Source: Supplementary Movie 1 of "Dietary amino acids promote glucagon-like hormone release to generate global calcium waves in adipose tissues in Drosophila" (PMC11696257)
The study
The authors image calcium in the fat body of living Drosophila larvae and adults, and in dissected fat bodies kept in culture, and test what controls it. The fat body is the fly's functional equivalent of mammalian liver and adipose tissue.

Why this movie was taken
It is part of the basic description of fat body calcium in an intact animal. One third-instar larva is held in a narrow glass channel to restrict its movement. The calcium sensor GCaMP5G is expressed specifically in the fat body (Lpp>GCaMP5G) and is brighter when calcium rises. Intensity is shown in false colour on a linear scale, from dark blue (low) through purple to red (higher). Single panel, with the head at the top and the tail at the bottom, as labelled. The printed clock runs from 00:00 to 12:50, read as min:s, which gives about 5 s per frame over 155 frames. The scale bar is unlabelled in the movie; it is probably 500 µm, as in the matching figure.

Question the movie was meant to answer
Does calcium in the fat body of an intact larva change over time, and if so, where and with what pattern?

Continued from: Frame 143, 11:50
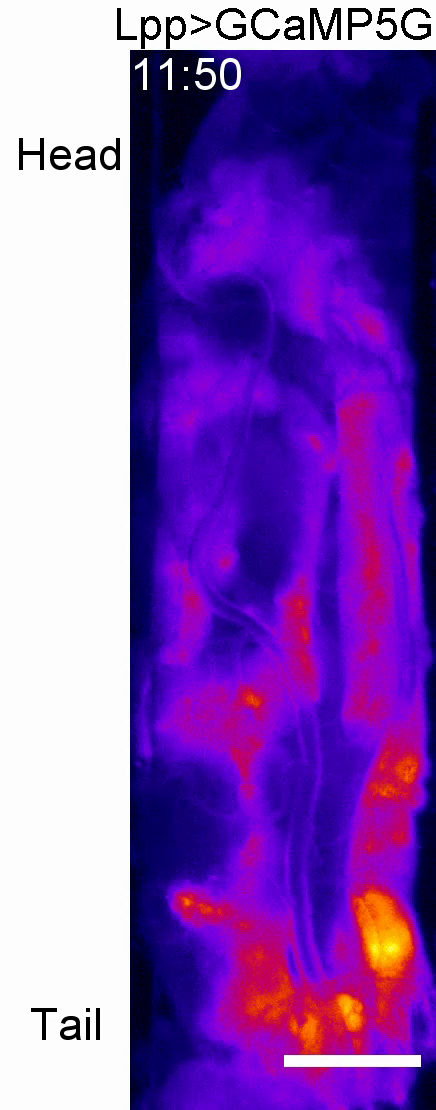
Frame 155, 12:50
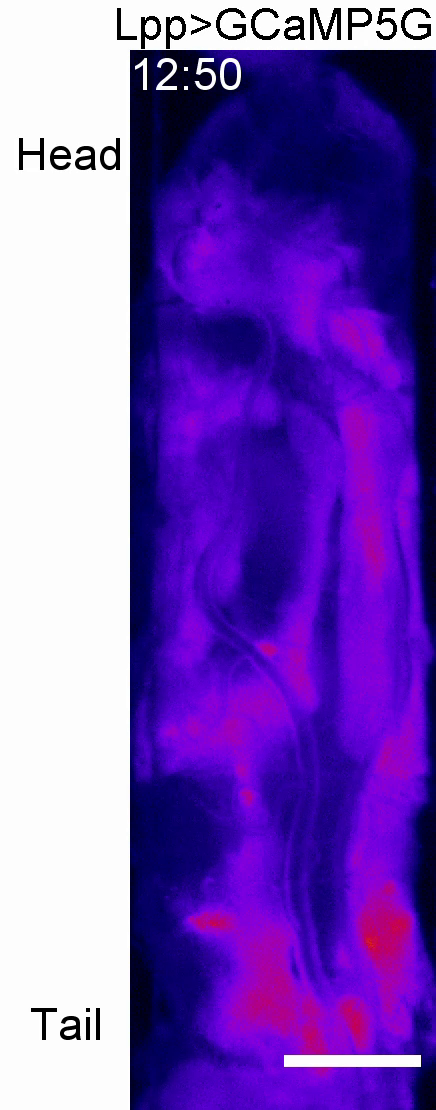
The fat body has finished its third calcium transient and returned to a mostly quiet state. Most of the tail and posterior flank lose GCaMP5G signal quickly up to about 12:10. The strongest group, in the later-starting tail lobe, shrinks and dims more slowly and is only modestly raised by 12:50, so its cells probably take longer to shut off release or entry and pump calcium out. The head lobes stay low throughout the larva's repeated stretching and retraction.

A few cells beside the curved tube at mid-body brighten slightly from 12:40. They could be early sensitive cells, but the change is small and no fourth wave is visible before the movie ends. The group at the front of the opposite tail lobe stays at about the modest level it holds between events.

Across the movie, the intact larva's fat body shows three recurrent waves, starting roughly four minutes apart and running broadly head to tail through scattered foci, with the third clearly weaker. The pattern suggests a repeated shared cue plus local spread, but the movie cannot identify either mechanism.

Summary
The larval fat body behaves as an excitable tissue: its cells repeatedly raise and clear cytosolic calcium, in an order that runs broadly from head to tail. In the first wave, GCaMP5G rose behind the head by 00:15, lit the tail by 01:00 and peaked there at about 01:35 to 02:15; it was nearly gone by 03:25. The second began with a faint mid-body focus at 03:45 and the other side's anterior flank by 04:10, filled the tail by 06:20 to 06:40 while the head recovered, and faded by about 08:30. The third started weakly at 08:20, strengthened from 09:00, reached the tail by 10:20 to 10:40 and was mostly over by 12:10. It was weaker, with about half as much tissue strongly active at its peak.

Each transient lasted roughly two minutes, with about 70 to 90 s above half height in the head and tail. Scattered cell groups fired ahead of any continuous front, then enlarged and merged. This movie does not show the mechanism. In the same study's other movies, isolated fat body is nearly silent alone but active beside brain tissue, starved larvae lacking the adipokinetic hormone (AKH) receptor stay mostly dark while controls flash, and Gαq knockdown leaves only small local activity in isolated tissue given AKH. A hormonal cue acting through AKH receptor, Gαq and probably IP3-driven release is therefore the leading explanation, with gap junctions aiding local spread.

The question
Yes: fat body calcium changes over time in this intact larva, as three recurrent waves starting about four minutes apart. The movie answers this clearly for one animal. Quiet states at 00:00, 03:25 and 12:50 contrast with 06:40, when the tail is intensely active and the head has recovered, and with 09:50, when clusters are active along both flanks. The signal changes independently of head retraction, so movement alone cannot explain it, although two body-wide drops of about 15% coincide with retractions (02:20, 07:00). The pattern is answered only partly: the order is broadly head to tail but patchy and sometimes locally reversed, and out-of-focus tissue may hide connections. Regularity across animals and cause remain unanswered here.

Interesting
1. Distant cells fire before the fat between them (tail at 05:20 and 10:10). If the bar is 500 µm, activity sweeps one flank at about 45 µm per second in the first wave, far faster than the gap-junction waves of stressed wing discs, about 0.8 µm per second [PMC4980486]. A circulating cue that triggers sensitive cells, which then recruit neighbours, would explain both. In the study's isolated fat body, knocking down the gap-junction protein Inx2 leaves many separate small patches that still fire, as this predicts. Doing the same in an intact larva, and timing hormone release against each wave, would test it.

2. Some sites recur as early responders, including mid-body groups and one head lobe's rear edge, which was among the first to brighten at 00:15, stalled around 07:20 to 08:45, and led its lobe at 09:00. They may have more receptors or fuller stores. I am moderately confident, because tissue shifts. A tail group also flared for only about 15 s at 08:40 and again at 09:25, so local firing need not launch a wave. Tracking marked cells across many waves, with IP3-receptor knockdown in single-cell clones, would test this.

3. The leading side switched between the first and second waves, and the flanks recovered at different times. The two sides may share a rhythm but be loosely coupled. This is seen clearly, but in few waves. Longer two-sided recordings, with one side locally stimulated or ablated, would test it.

